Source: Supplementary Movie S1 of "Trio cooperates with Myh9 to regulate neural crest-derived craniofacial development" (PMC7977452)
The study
The authors ask what the Rho-GEF Trio does in neural crest cells (NCCs) and in the craniofacial tissues that come from them, using morpholino (MO) knockdown in zebrafish, conditional knockout mice and cultured NCCs.

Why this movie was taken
It compares NCC behaviour in live Tg(sox10:egfp) zebrafish embryos, in which the sox10 promoter drives EGFP (green) in NCCs and their derivatives. Two labelled embryos share the field: left, standard control morpholino (con MO); right, translation-blocking trio morpholino (trio MO). The text cites the movie with lateral views. The two embryos do not lie in the same orientation. In the matching still figure, white arrows mark the cranial NCC streams; the three arrows beside each embryo here probably do the same. Methods give one image every 5 min for 7 h, at 12-16 somites or 21-27 hours post-fertilization; which stage this file covers is not stated. No clock or scale bar is visible in the first and last frames.

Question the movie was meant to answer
How do the position, arrangement and movement of the EGFP-labelled cells over time compare between the control and trio MO embryos?

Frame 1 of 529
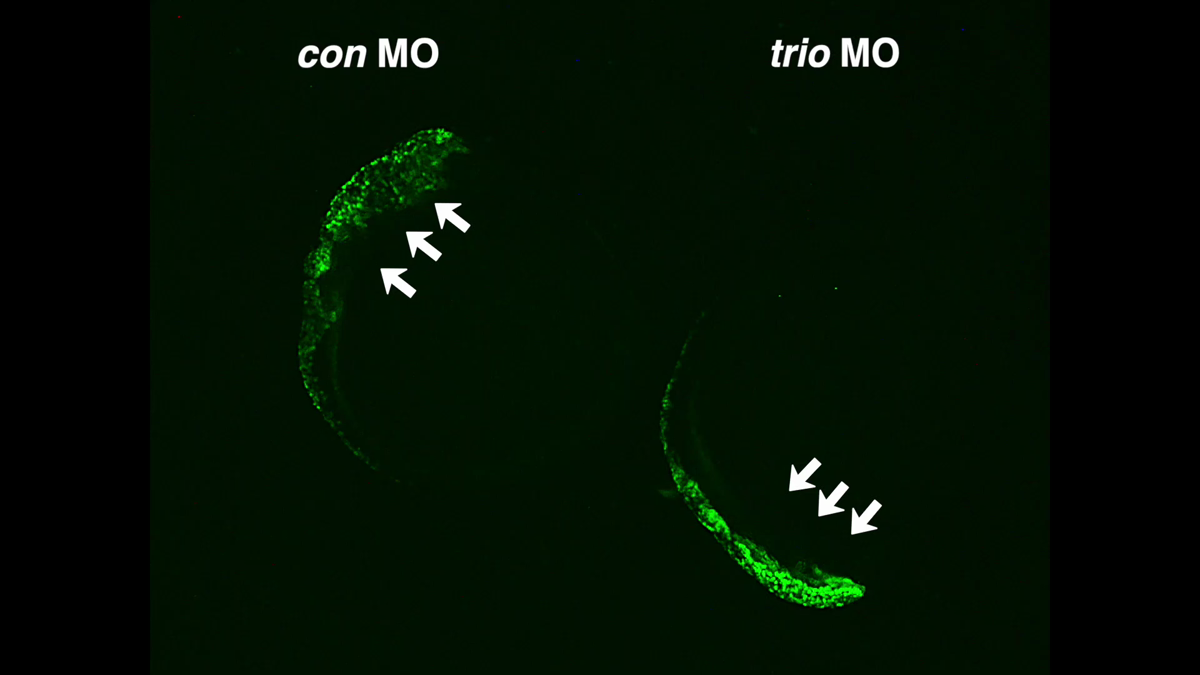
Cranial neural crest cells arise along the dorsal neural tube, loosen from their neighbours and crawl ventrally in streams toward the pharyngeal arches, where they build much of the facial skeleton. Trunk crest matures later, in head-to-tail order. Crawling depends on Rac- and Rho-driven actin protrusion and contraction, and Trio, known from other work to activate RhoG, Rac1 and RhoA [PMC3253119], could supply part of that control; frog crest needs it to migrate [PMC12083869]. The knockdown asks whether zebrafish crest needs Trio to leave the dorsal side and form streams.

Both embryos still curl around the unlabelled yolk, which probably fits the 12-16 somite window or soon after, and both have specified crest, since sox10-driven EGFP runs from a broad head domain to a thin, beaded line of cells in the trunk. In the control, cranial crest has spread into a wide sheet of fairly separate cells reaching toward the yolk. A compact cluster behind it may be a separate crest group or the otic placode, which also expresses sox10. In the trio morphant, cranial cells stay crowded in a narrow, bright dorsal band, with only a small ventral extension near the front of the head.

Morphant crest therefore looks less dispersed here, but one image cannot show when or how that arose, and a different roll of the body, developmental delay or morpholino toxicity could also narrow the band.

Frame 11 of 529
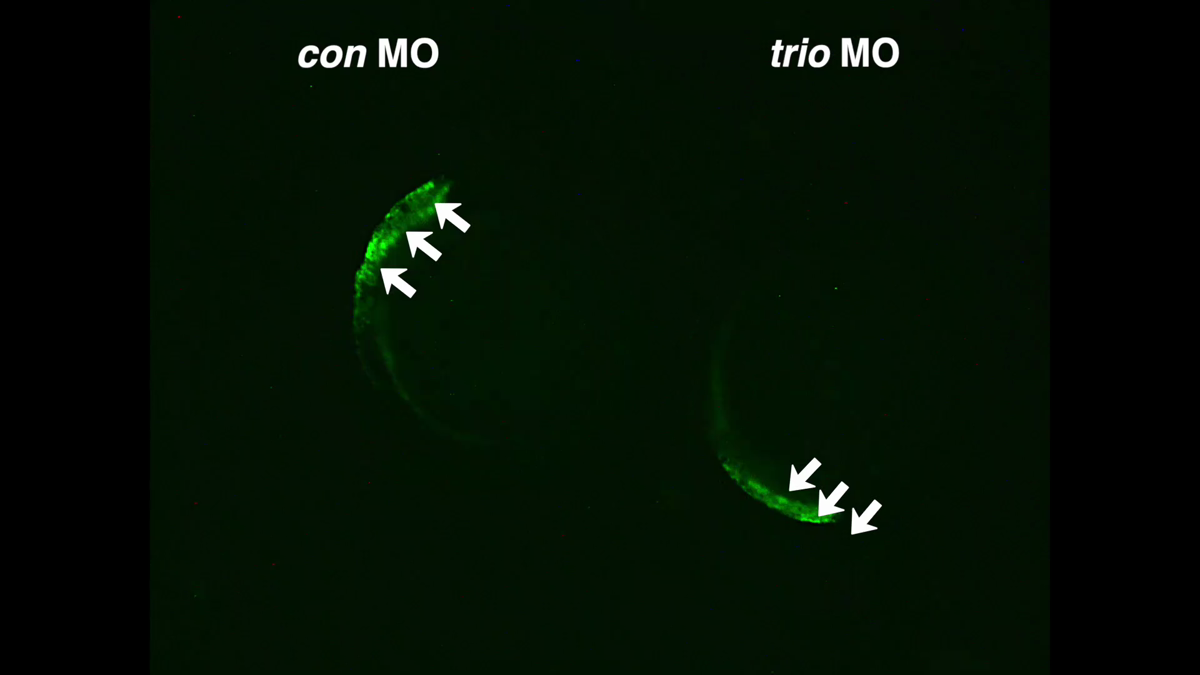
Crest cells do not crawl back dorsally, switch off EGFP and rejoin a shorter domain within minutes, so this is probably an earlier stage of the same embryos and the opening frame a later still placed ahead of the series. In both, the labelled domain is shorter and carries less total signal, and the beaded trunk line has given way to diffuse signal, as expected before trunk crest switches on sox10. The cells are also much less sharp here, so a different focal level explains part of the difference.

Taken as the true start, both embryos have specified cranial crest, still mostly confined to a narrow band along the head. Control cells already form brighter patches toward the yolk beside the arrows, perhaps early streams. The morphant's band is thinner, with no clear ventral outgrowth, but differing orientation makes this weak evidence for a Trio requirement.

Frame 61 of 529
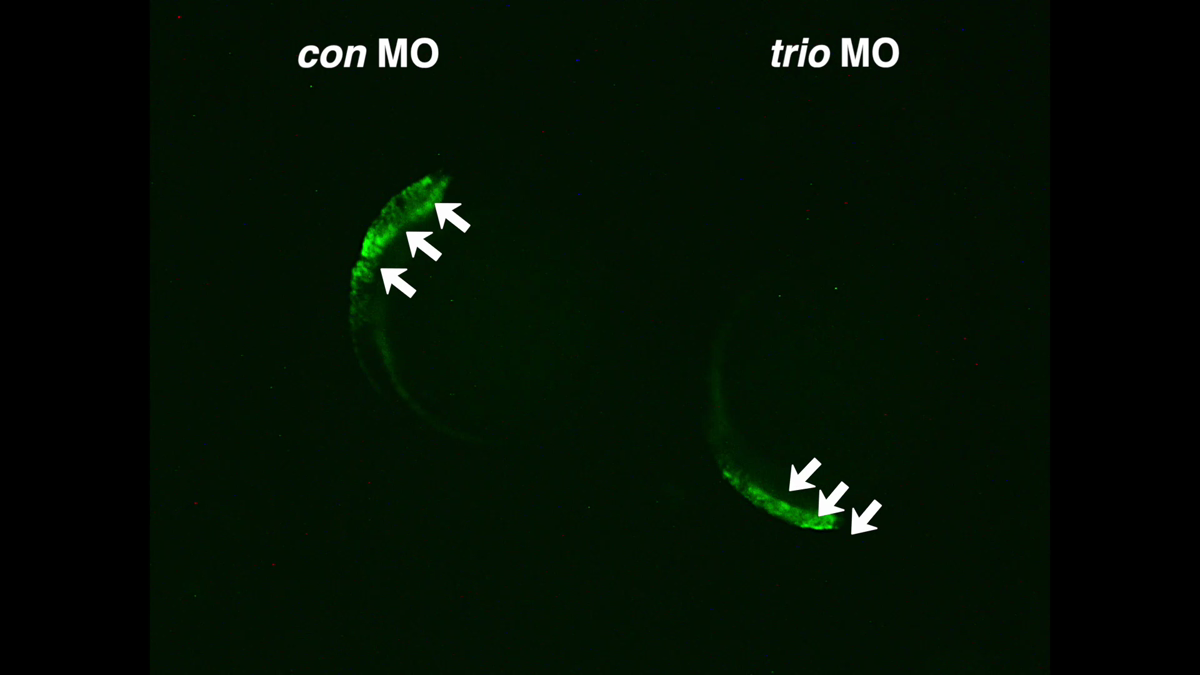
Cranial crest in both embryos stays close to its dorsal starting position. For most of this interval the cells scarcely rearrange, and only at its end does the control pattern shift slightly. Control cells now fill the front of the head band more evenly, and EGFP is more continuous along its yolk-facing edge. A clearer notch separates this group from the crest behind it. That could be an early division into streams, which in zebrafish form beside particular hindbrain segments, but a small shift of the embryo could also sharpen the gap.

The morphant's crest also fills in and slightly thickens at the front, so its cells are still present and expressing the reporter. It forms no distinct ventral stream, though neither embryo has yet made a long one. Trunk signal remains faint in both. The difference between embryos has not clearly grown, so a migration defect is still unproven.

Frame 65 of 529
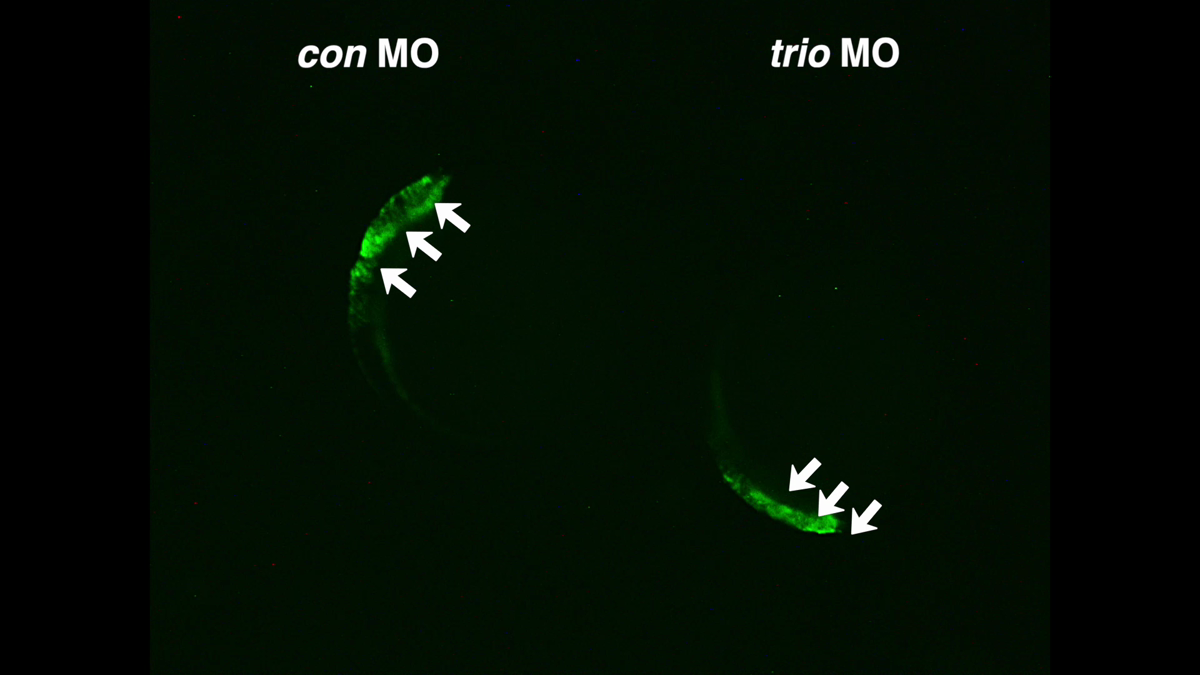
Cranial crest in both embryos stays along the dorsal side of the head, and no new stream leaves either band. The one change comes as a single small step between still moments, probably one time-lapse interval. Across it the control cells keep their notch and yolk-facing edge, so the gap noted earlier persists, as an early stream boundary would, though persistence alone does not prove it is one. Slightly darker spaces among the front cells could reflect local loosening or a change of focus.

The morphant's crest shifts slightly outward at the front, away from the yolk, and looks a little fuller there. This is more likely embryo growth or drift than ventral migration, which would carry cells toward the yolk.

Faint trunk signal shrinks in both embryos as the background darkens. EGFP is too stable to vanish this quickly, so this is probably an imaging change rather than sox10 shutdown. The interval adds no evidence for a Trio-dependent difference in movement.

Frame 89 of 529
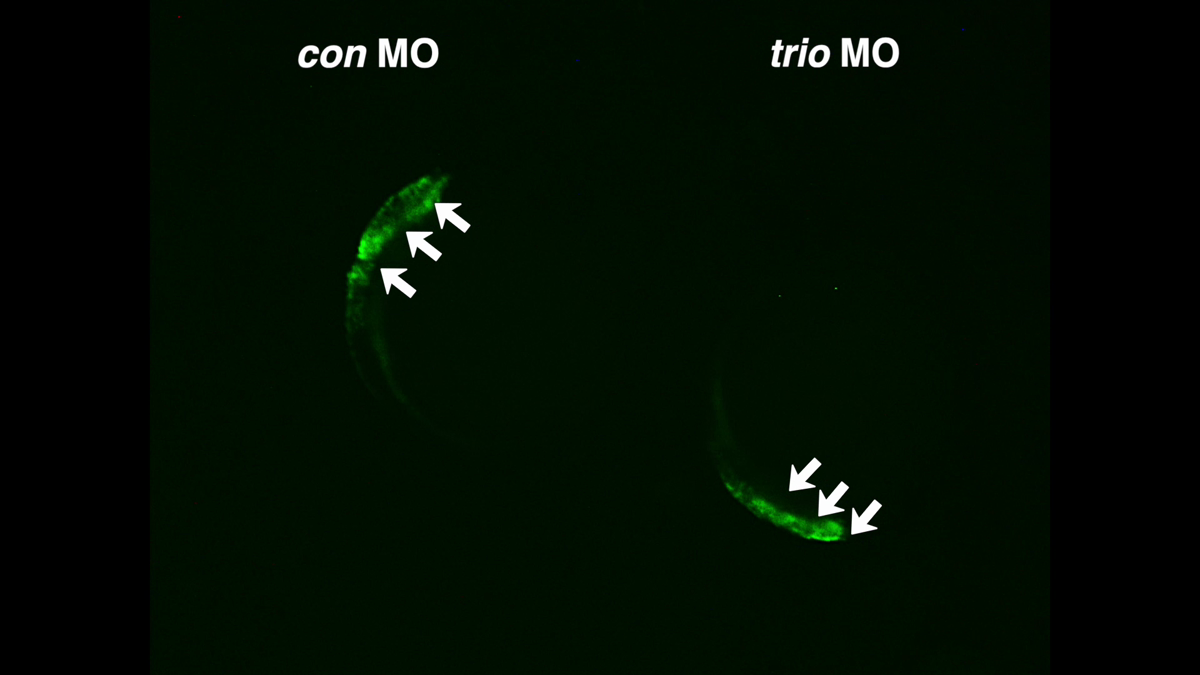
Cranial crest in both embryos is slowly rearranging within the head band, and still no long stream reaches toward the yolk. In the control, the dim area among the front cells noted earlier persists and widens, leaving a thin dorsal edge and a brighter strip along the yolk-facing side. Cells may be loosening and moving ventrally, but both embryos soften in focus a little with each new image, so blur could dim the same area, and an oblique view of left and right crest could look similar. The notch holds, with a dense cluster just ahead of it.

The morphant's crest also changes: its front end grows rounder and fuller around a slightly dimmer centre, so these cells or the tissue carrying them are not static. The whole band also shifts away from the yolk, by similar small amounts in each image, which fits head growth or drift better than ventral crawling. It remains narrow farther back.

Control crest looks more open and subdivided, but the difference remains modest, and the embryos' differing orientations could contribute to it. Delayed dispersal after Trio loss is possible but unproven.

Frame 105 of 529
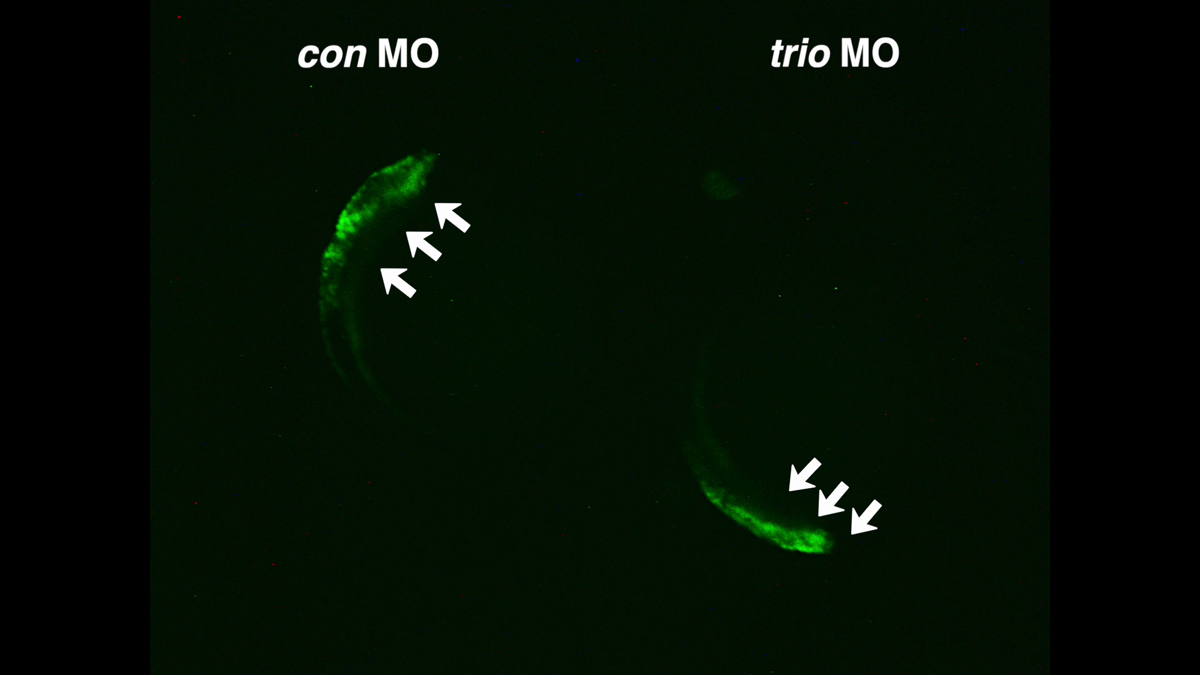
Cranial crest in both embryos keeps its arrangement while the visible outlines jump. Head and trunk signal shift together, away from the fixed arrows and the yolk, in one early step of more than half the head band's width, and then barely change. Crawling crest would instead advance ventrally relative to its own tissue, and growth could not move a head so far between two images. Each embryo shifts outward from its own yolk although the two face differently, which best fits a new focal level through bodies curved around the yolk, or both embryos rolling at once.

Within the control band, the dim area among the front cells persists between a thin dorsal edge and a broader yolk-facing strip. The notch also survives the shift, with a bright group of cells on each side, which supports real subdivision of the crest rather than a chance view. No long ventral stream has left.

The morphant's crest keeps its rounded front and narrow rear, again without a distinct stream. It looks wider than before, but the change comes in the same step, so it is not evidence of spreading. Trio's role in migration remains unresolved.

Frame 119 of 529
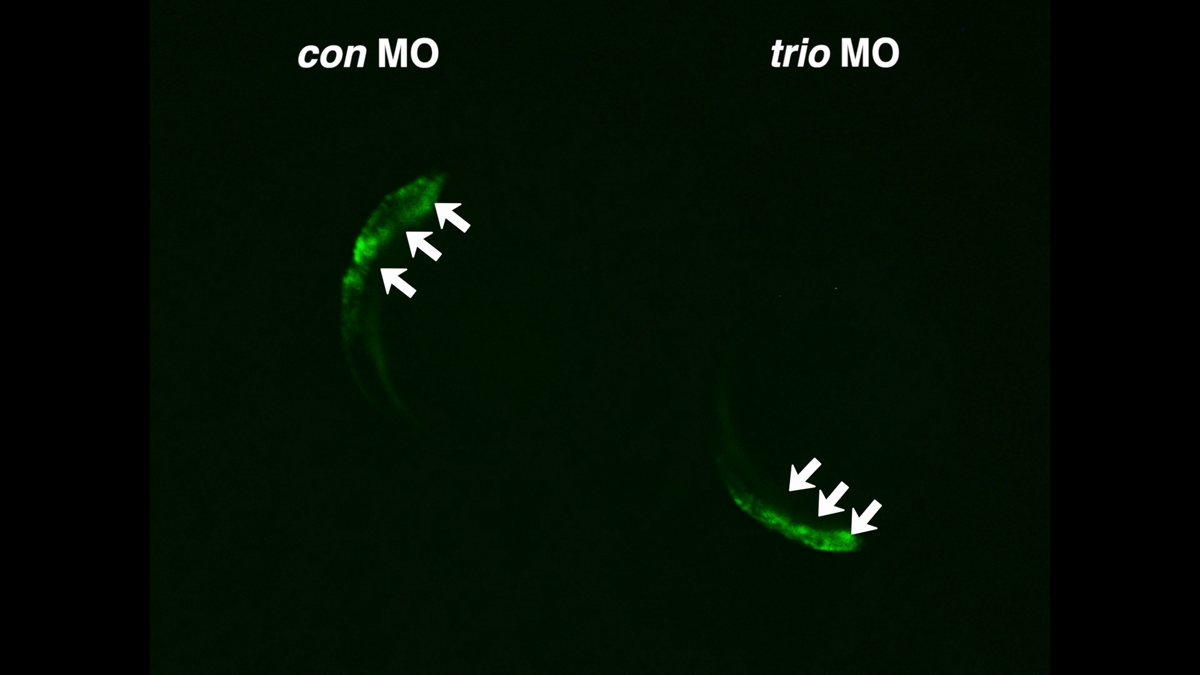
Cranial crest in both embryos keeps its arrangement while the embryos are carried back toward the arrows in two quick steps with a pause between them. Head crest and faint trunk signal move together, so this is not ventral crawling, even though the cells now lie closer to the arrow tips. Because it largely reverses the control's earlier outward shift, drift, repositioning or a return of the focal level explains both movements better than growth.

Relative to their own tissue, control cells still form a broad front group and a dense cluster, with the notch and another bright group behind. The front group now looks more evenly filled, but the control's cells are also at their least sharp so far, so blur probably fills the gap rather than cells closing it.

The morphant's crest stays a thin band with small dark spaces, perhaps slight local loosening, and no ventral stream. Trio's role remains untested by this interval.

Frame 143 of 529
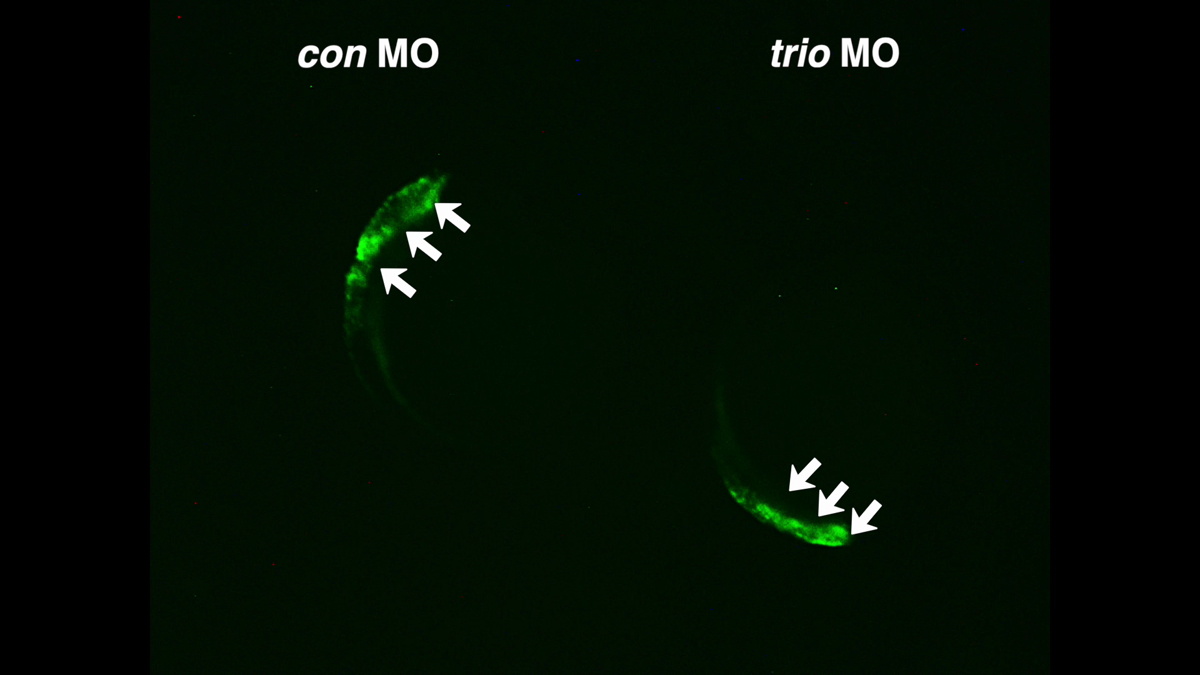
Cranial crest cells probably rearrange little here; both embryos instead brighten and sharpen together, and the head moves only slightly. Migration would not raise signal in both embryos at once, so a small change of focus or exposure is the likelier cause. The control's front group again shows a dim area between a thin, beaded dorsal edge and a brighter yolk-facing strip, so the even filling I noted last time was temporary. The dense cluster behind it shines as a solid block, with an arm of cells on its yolk-facing side near the middle arrow. That arm could be an early ventral stream, but it was already faintly visible, and it does not lengthen. The persistent notch still separates the cluster from the crest behind it.

The morphant's crest also resolves into brighter clumps with darker gaps, so its cells are not a featureless, immobile mass. Its whole band shifts slightly, its front end drawing back from the arrow, which fits tissue movement better than crawling. No cells visibly extend ventrally from it. The control looks more subdivided, consistent with Trio aiding dispersal, but differing orientation or developmental delay remains possible.

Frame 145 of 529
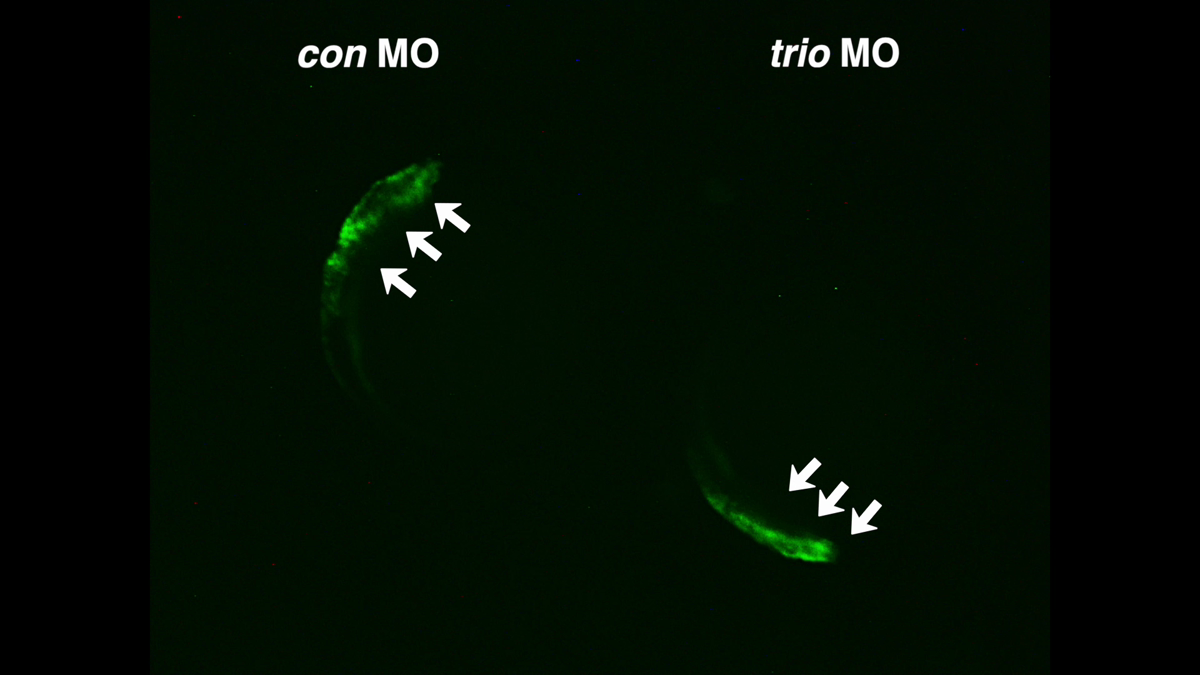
Both embryos appear farther from the arrows in one abrupt step after a still moment, because a different level of each curved body probably came into view. Head crest and faint trunk signal move together, too fast and in the wrong direction for ventral crawling. Each embryo shifts away from its own yolk, and the two therefore move in different directions, which a sliding dish would not produce; a change of focal level fits best, though both could have rolled. In the morphant, a second faint trunk line appears, as it did with the earlier outward shift, so that line also tracks level rather than new expression.

Relative to their own tissue, control cells keep the notch with bright groups on either side. The dim space among the front cells widens between a thin dorsal edge and a yolk-facing strip, but its sudden change with position suggests that the level viewed contributes. The closeness of control cells to the middle arrow is lost in the same step, so it was no measure of ventral migration.

The morphant's crest remains a narrow, clumpy band without a ventral stream. This step adds no real evidence about Trio's role.

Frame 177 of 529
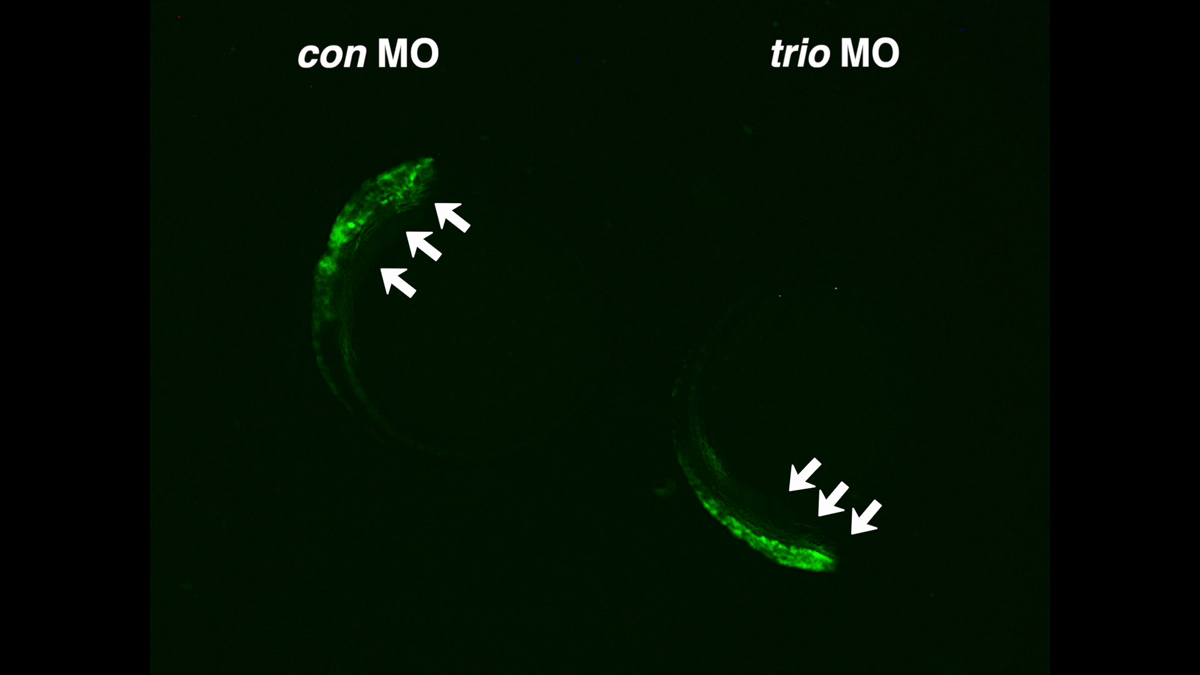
Cranial crest cells probably barely rearrange here; instead, a refocus partway through reveals how they were already arranged. Cells in both embryos sharpen together, mostly in one step, far too fast for migration or new EGFP, so the longer, clearer trunk lines are not evidence of fresh sox10 expression either. Both bands shift slightly outward with their trunks in that same step, so this is not crawling.

In the control, the front group resolves into many small bright cells separated by dark spaces across the width of the band, which fits a loosened, mesenchymal population. These cells occupy much of the dim area I described earlier, so that gap was at least partly blur. The notch survives refocusing, strengthening the case for real subdivision.

The morphant's crest resolves into packed clumps along a narrow strip, with no clear stream. Fine streaks also appear on the yolk side of both embryos, running parallel to the body along head and trunk alike. Cells crawling ventrally would point across the body, and cranial streams would not continue down the trunk, so the streaks probably belong to the focal level or another tissue. Tighter packing fits impaired dispersal without Trio, but delay or viewing angle could also produce it.

